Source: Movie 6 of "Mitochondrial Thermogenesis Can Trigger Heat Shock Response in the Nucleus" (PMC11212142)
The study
The authors ask whether heat made by mitochondria can affect other parts of a mammalian cell. They use heat shock factor 1 (HSF1), a heat-sensitive factor that acts in the nucleus, as a reporter, and treat cells with FCCP, a protonophore that carries protons into the mitochondrial matrix and uncouples respiration.

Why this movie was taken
It is one of a set repeating the live FCCP test in several cell lines. It shows HEK293T cells stably expressing HSF1-EGFP (green; reports where HSF1 is), in FCCP-containing medium. It continues an earlier movie of the cells in normal growth medium and is followed by one in normal medium again. Real-time confocal microscopy, single panel, one colour. The study used 37 °C for this live imaging and generally 100 µM FCCP; neither is stated separately for this movie. Printed clock 0 to 29 min, 24 frames, so about 1.3 min apart if evenly spaced. Scale bar 50 µm.

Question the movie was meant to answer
Does the HSF1-EGFP signal change in HEK293T cells while they are in FCCP, and if so how, when and in which cells?

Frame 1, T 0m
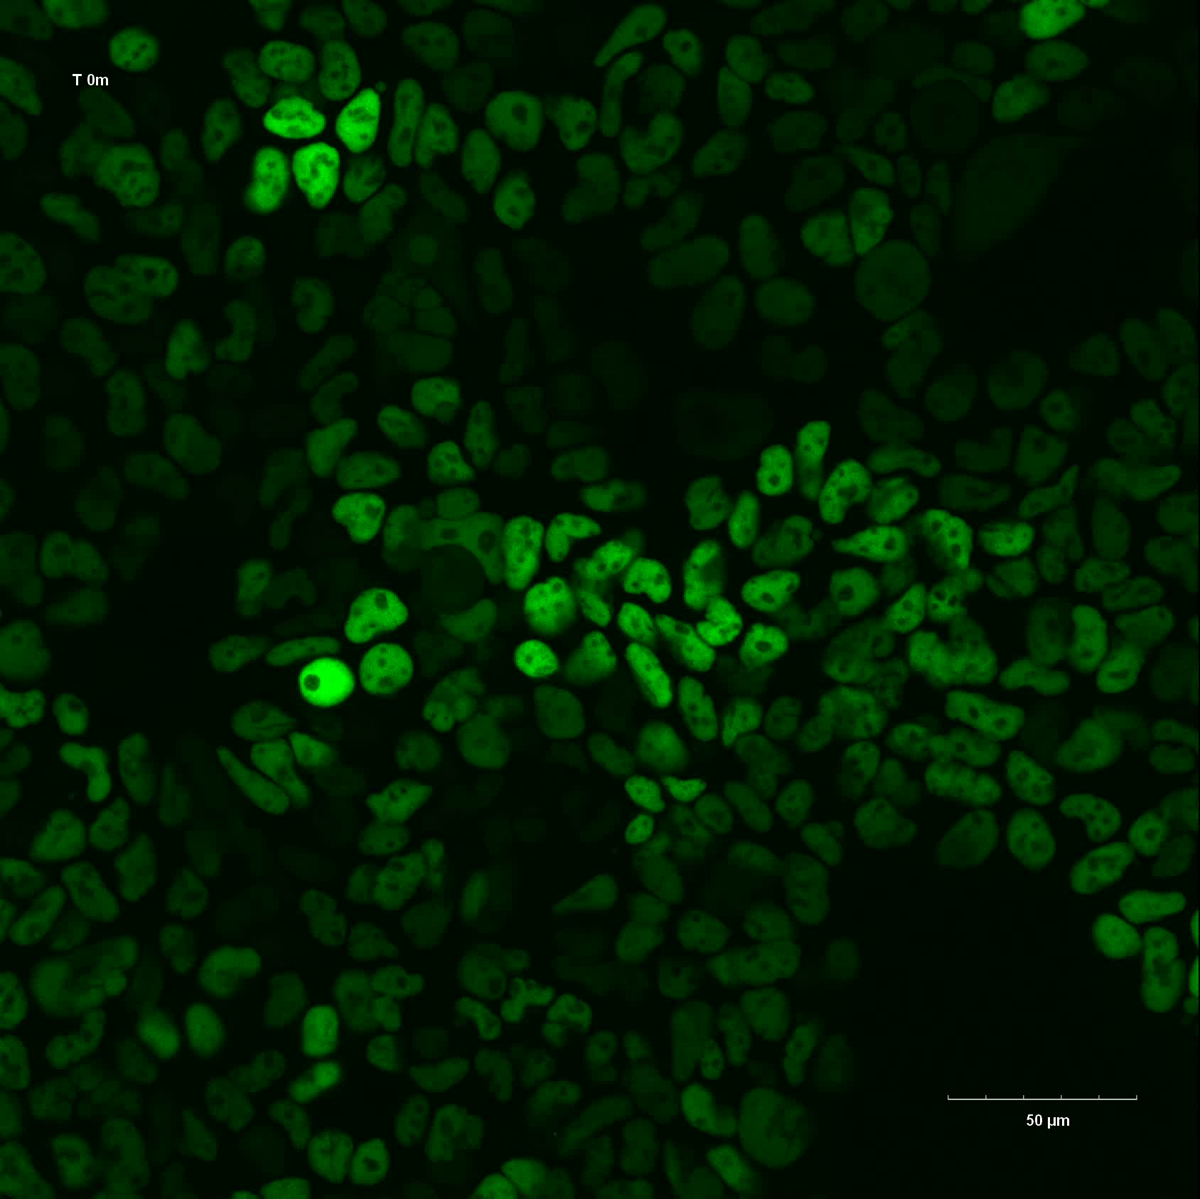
These HEK293T cells carry HSF1-EGFP, the master activator of the heat-shock response. From other work, chaperones such as HSP70 and HSP90 hold HSF1 as an inactive monomer. When heat or misfolded protein occupies those chaperones, HSF1 forms trimers, binds heat-shock elements and, in human cells, gathers on pericentromeric satellite III DNA as nuclear stress bodies, seen as bright foci (PMC3704536). FCCP carries protons across the inner mitochondrial membrane, so respiration runs without making ATP and its energy leaves as heat. The experiment asks whether HSF1 in the nucleus responds. Foci alone would not prove heating, since ATP loss, acidification or proteotoxic stress might also activate HSF1.

At the clock's zero, HSF1 looks unactivated: it fills most nuclei fairly evenly, leaves dark holes that are probably nucleoli, and forms no clear foci, just as in the preceding recording of this field in normal medium. The cytoplasm is nearly dark in most cells. HSF1 is therefore already nuclear, so a response should appear mainly as redistribution within the nucleus rather than import. Expression varies widely between neighbours, and one rounded cell is exceptionally bright, perhaps an overexpressing or unhealthy cell. A few large, dim, rounded profiles contain darker, nucleolus-like regions and were already present, with those regions, in the preceding recording, so they are more likely unusually large interphase nuclei, perhaps polyploid, than mitotic cells. Each nucleus is best compared with itself over time.

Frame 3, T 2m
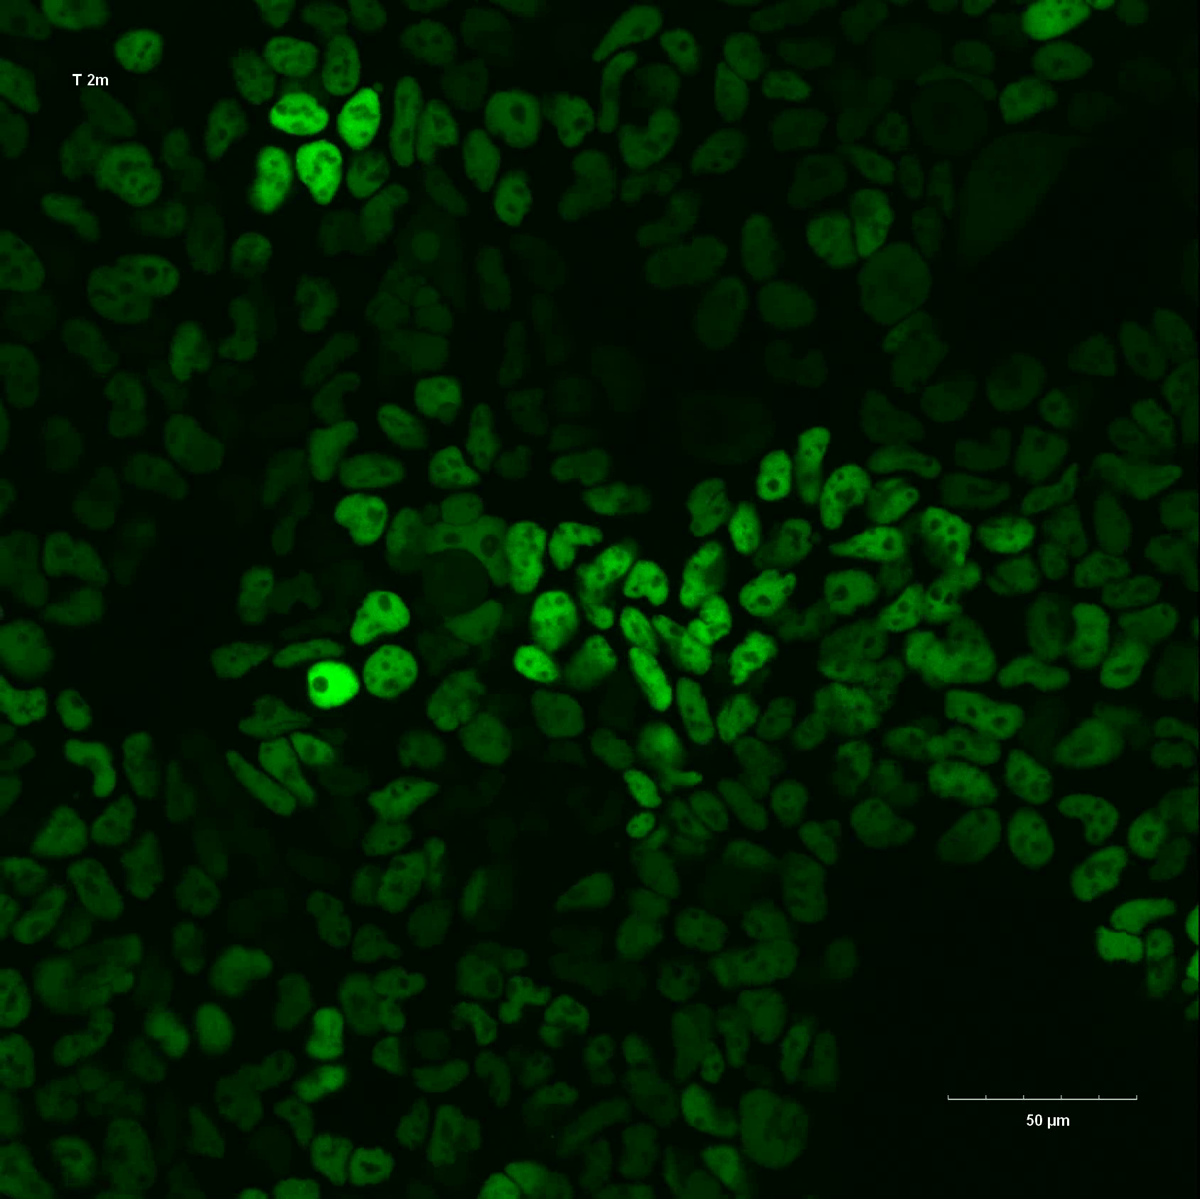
HSF1 has not visibly responded in these first two minutes. It still fills the nucleoplasm around the same dark, probably nucleolar, holes, with no convincing foci, no consistent change in brightness and no spill into the cytoplasm, in either strong or weak expressors. In other work, FCCP collapses the mitochondrial proton gradient within seconds to minutes, so a lag would fit the slower steps downstream: heat or another stress must build up, chaperones must release HSF1, and trimers must form and gather on satellite DNA. How long the cells were in FCCP before the clock's zero is not stated.

Some nuclei do change shape. The very bright one loses its round outline, several in the central cluster become more indented, and a pair at the colony edge turns blocky. Volume change, cytoskeletal strain from ATP loss or acidification, or ordinary movement through the focal plane could each explain this, so it is not evidence of HSF1 activation.

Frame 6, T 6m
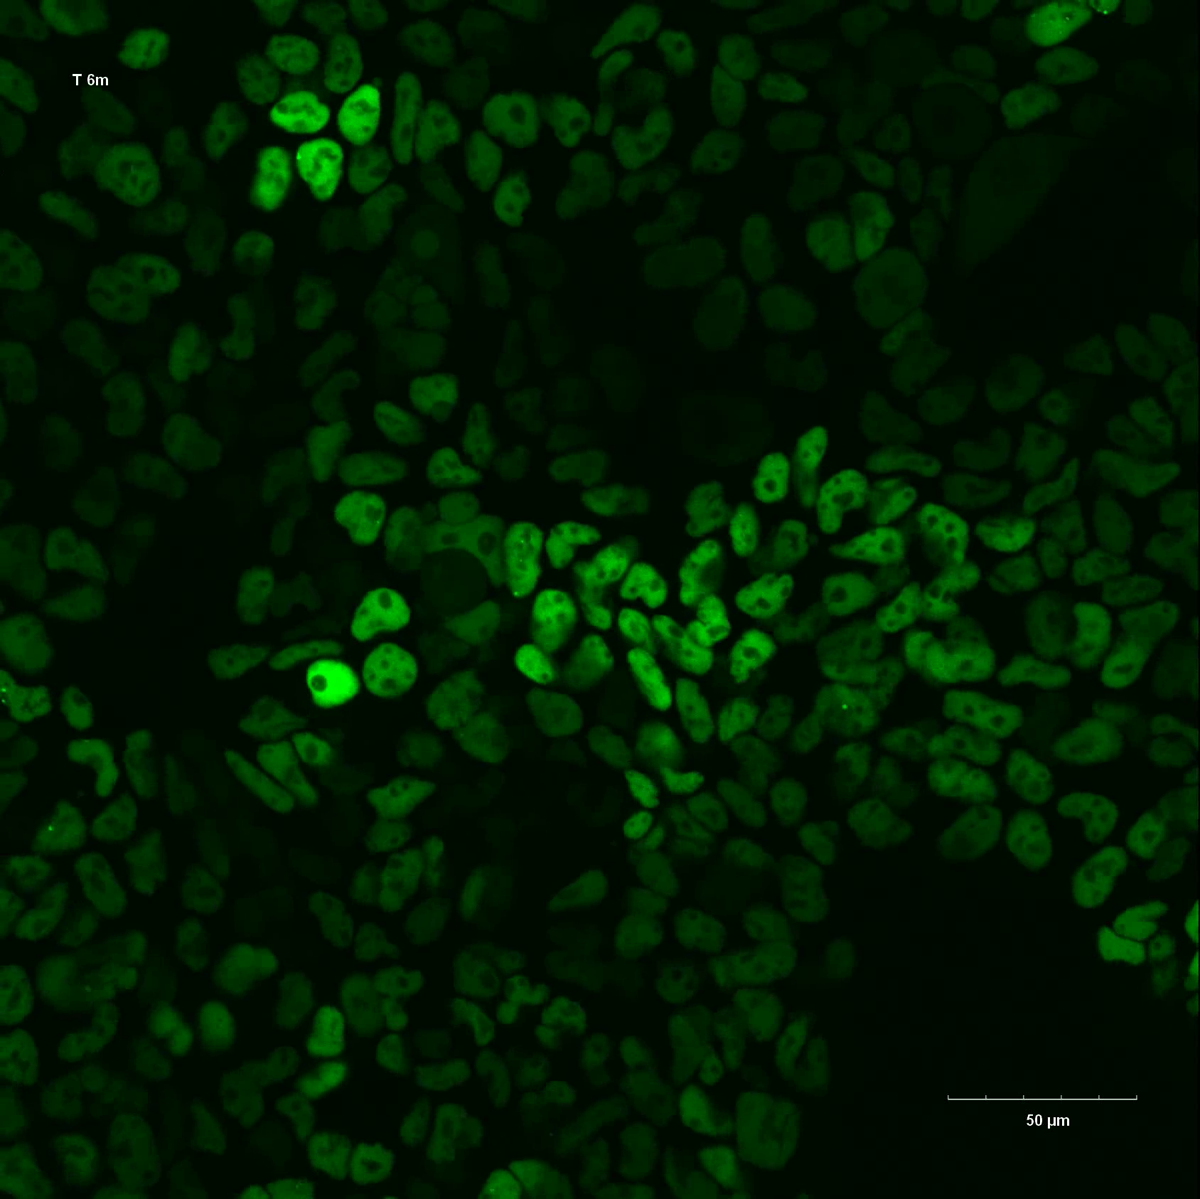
HSF1 has begun to condense into small bright foci, but only in a handful of cells, about 1% of the nuclei. Two moderately expressing nuclei on opposite sides of the field, one just beyond the central cluster and one in the outer colony, each show a faint speck from about 3 min, which has sharpened by 6 min. An elongated nucleus at the cluster's near edge goes from even at 5 min to several foci at 6 min. One of the four strong expressors in the distant bright group has a rim focus, and a strong expressor at the colony's far upper edge shows its first specks, one beside a presumed nucleolus.

The foci are probably early nuclear stress bodies, with trimeric HSF1 collecting on satellite III DNA, although no DNA or satellite marker confirms this. The nucleoplasm around them has not visibly dimmed, so only a small share of HSF1 has probably moved so far.

Most nuclei, including the single brightest, remain even, so high HSF1-EGFP alone does not trigger foci. Cells may differ in mitochondrial activity, chaperone reserve or cell-cycle stage. The delay supports the stepwise lag suggested earlier, but does not separate heat from ATP loss or acidification.

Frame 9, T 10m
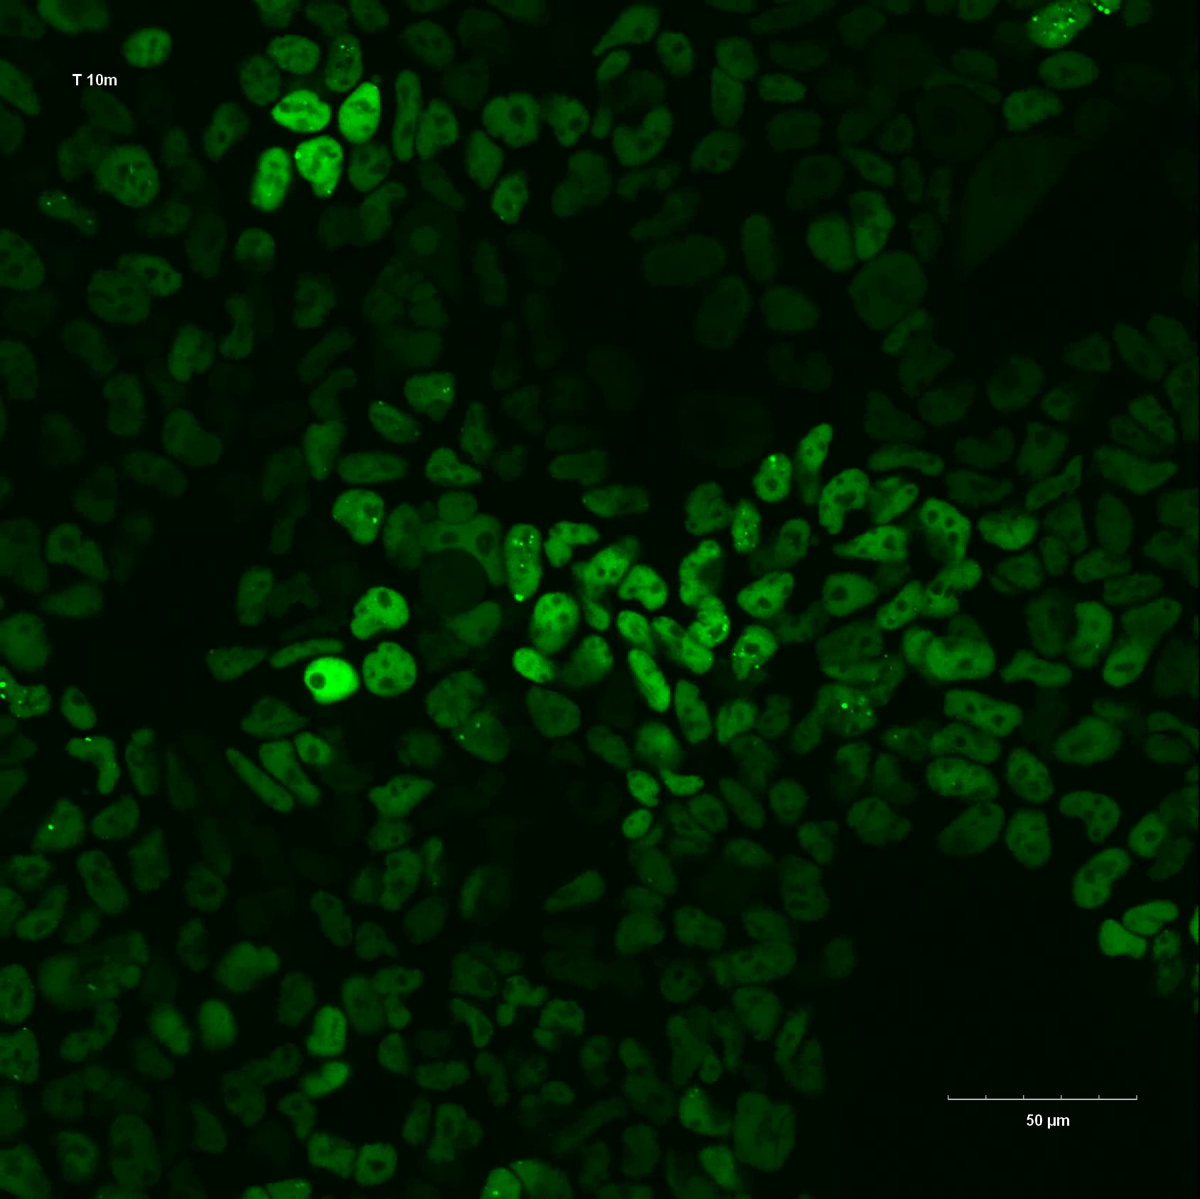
HSF1 activation is spreading to more cells, from about 1% of nuclei at 6 min to about 5% now, and deepening in those that had already responded. The elongated nucleus at the central cluster's edge keeps its foci in much the same places while they brighten and enlarge, especially at one tip, and the single-speck nucleus beyond the cluster gains several more by 10 min. Growth at fixed sites fits trimers adding to chromatin-anchored stress bodies, rather than clumps drifting in the nucleoplasm. Many foci sit at the nuclear rim or beside the presumed nucleoli, where pericentromeric heterochromatin often lies, which supports the satellite III reading without proving it.

The most intense responder is the strong expressor at the colony's far upper edge, which goes from a few specks at 6 min to several large foci. Its nucleoplasm has lost about a quarter of its signal since the start, against about 7% in a typical nucleus, so much of its diffuse HSF1 has probably moved into the foci. Elsewhere most HSF1 stays diffuse.

New responders are staggered: several nuclei in and around the cluster show foci by 8 min, and a dim, elongated nucleus far from it has them by 10. Neighbours in the same medium still differ, so the threshold is probably set within each cell, perhaps by chaperone reserve or mitochondrial load. Responders include both weak and strong expressors, but the single brightest nucleus remains even.

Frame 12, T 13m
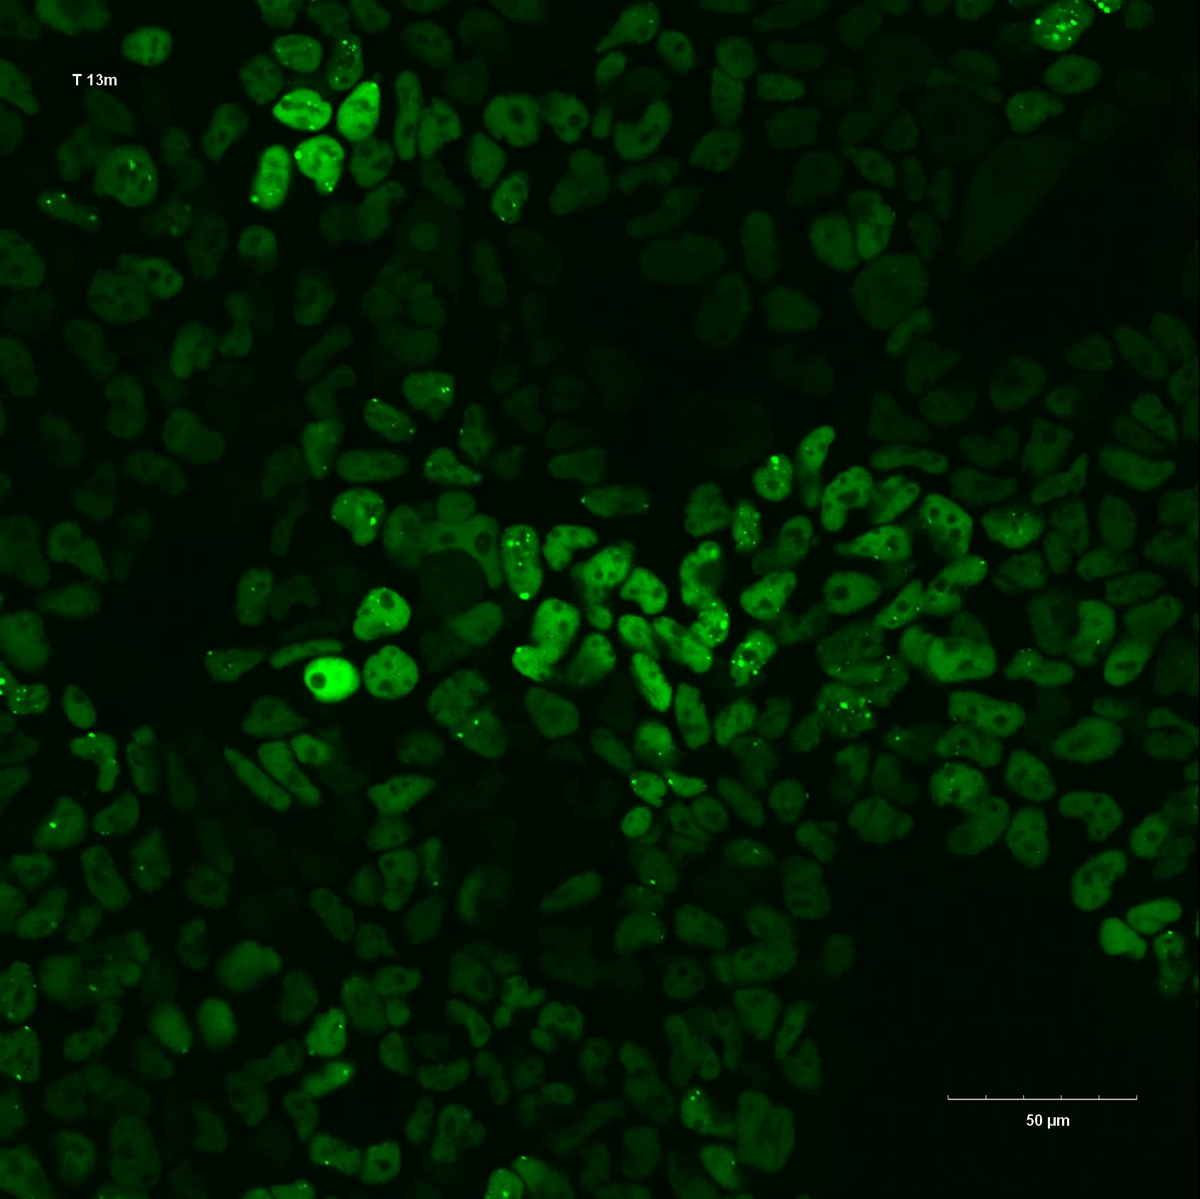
HSF1 activation is now both recruiting new cells and intensifying within earlier responders, and the share of nuclei with foci roughly triples in three minutes, from about 5% to 15%. In the central cluster, a nucleus with a few foci at 10 min carries many bright ones by 13, and the multi-focus nucleus just beyond it has one dominant focus among several smaller ones. These unequal sizes might reflect large satellite III arrays, such as those at 9q12, filling alongside the secondary sites reported in heat-shocked cancer cells (PMC7889540). The nucleoplasm remains bright in most responders, so the diffuse pool is far from exhausted, although the intense responder at the colony's far upper edge has now lost about a third of its diffuse signal.

New cells join steadily through the interval: a weakly expressing elongated nucleus above the cluster has specks at both tips from about 10 min that become distinct foci, and two small neighbouring nuclei below the cluster gain sharp specks by 13. Strong expressors in the distant bright group also show clearer foci at their edges. Responders are commoner among brighter nuclei, roughly two in five of the bright ones against fewer than one in ten of the dimmer ones, which fits a report that secondary stress bodies become more numerous and intense with HSF1 level (PMC7889540), although small foci are harder to see in dim nuclei. The brightest nucleus still looks even, so level is not the only factor. Continued recruitment from scattered places argues against a signal sweeping through the colony and fits cell-by-cell thresholds under a shared, sustained stress.

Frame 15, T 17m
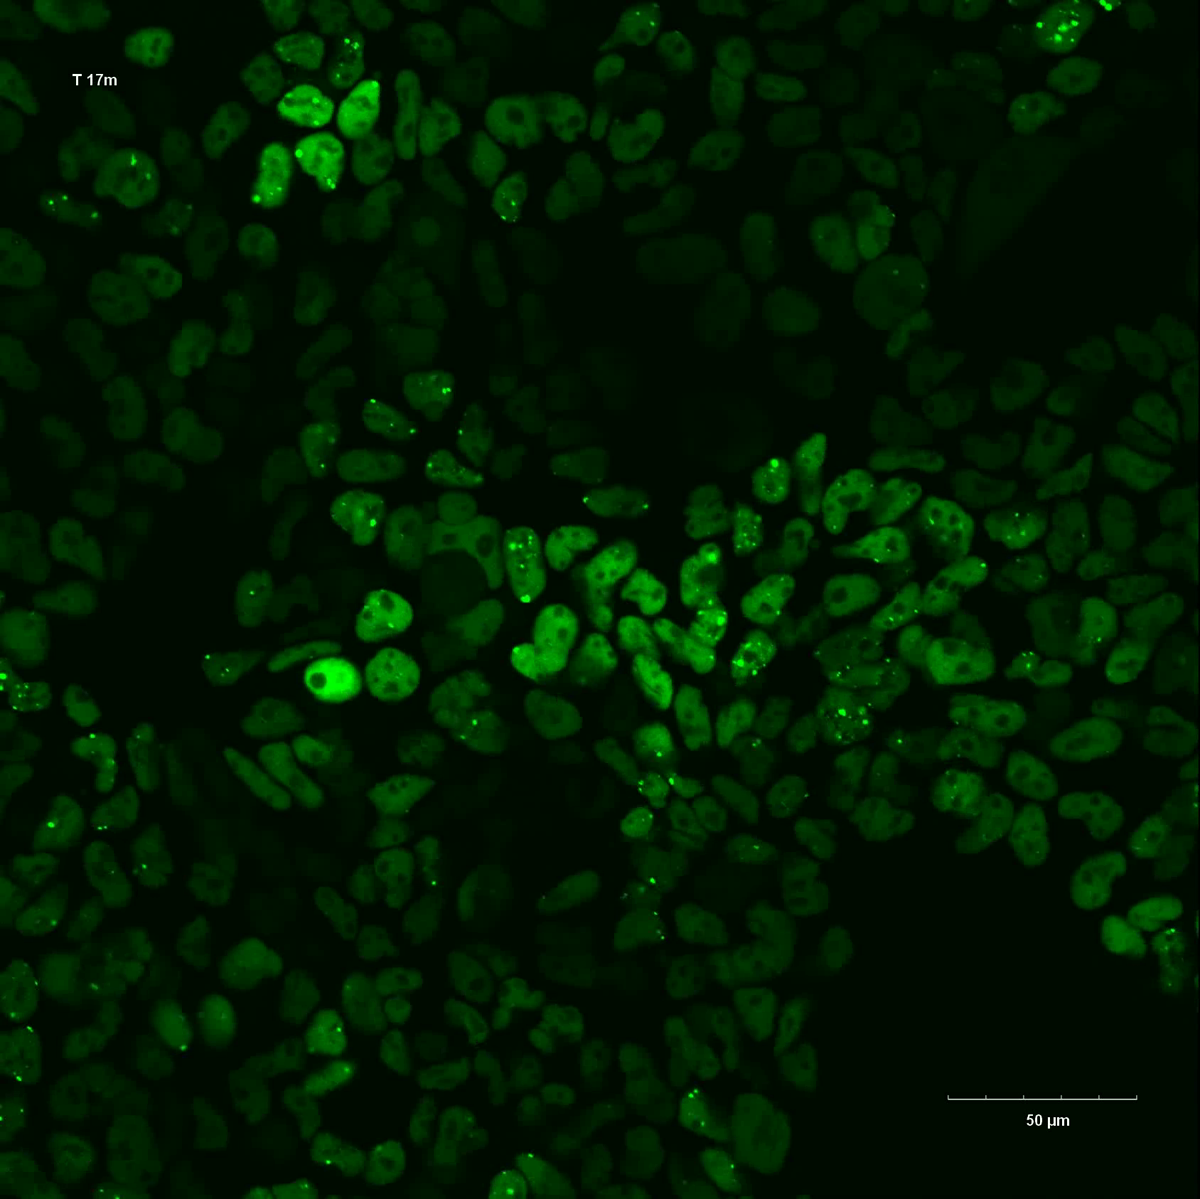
HSF1 activation is still advancing on two fronts: earlier responders add HSF1 to established foci, and new cells keep joining, taking the share of nuclei with foci from about 15% to about 21%. Foci present since 8 min have gained roughly a quarter more signal in these four minutes while keeping their places, including the dominant foci of the multi-focus nucleus beyond the central cluster. In heat-shocked HeLa cells HSF1 molecules exchange within stress bodies (PMC3704536), so such persistence probably means stable chromatin sites with HSF1 arriving faster than it leaves. Of the two small neighbouring nuclei below the cluster, one develops more distinct foci as its nucleoplasm dims; HSF1 may be leaving the diffuse pool, but nuclear movement through the focal plane could do the same.

Newer foci appear at the rim of a nucleus near the large cell-free gap, at one tip of an oval nucleus in the lower colony, and as a few specks in the large, dim, rounded nucleus beside another cell-free area, so an unusually large nucleus can respond as well.

The brightest nucleus and many others remain even, so after 17 min the response is still partial.

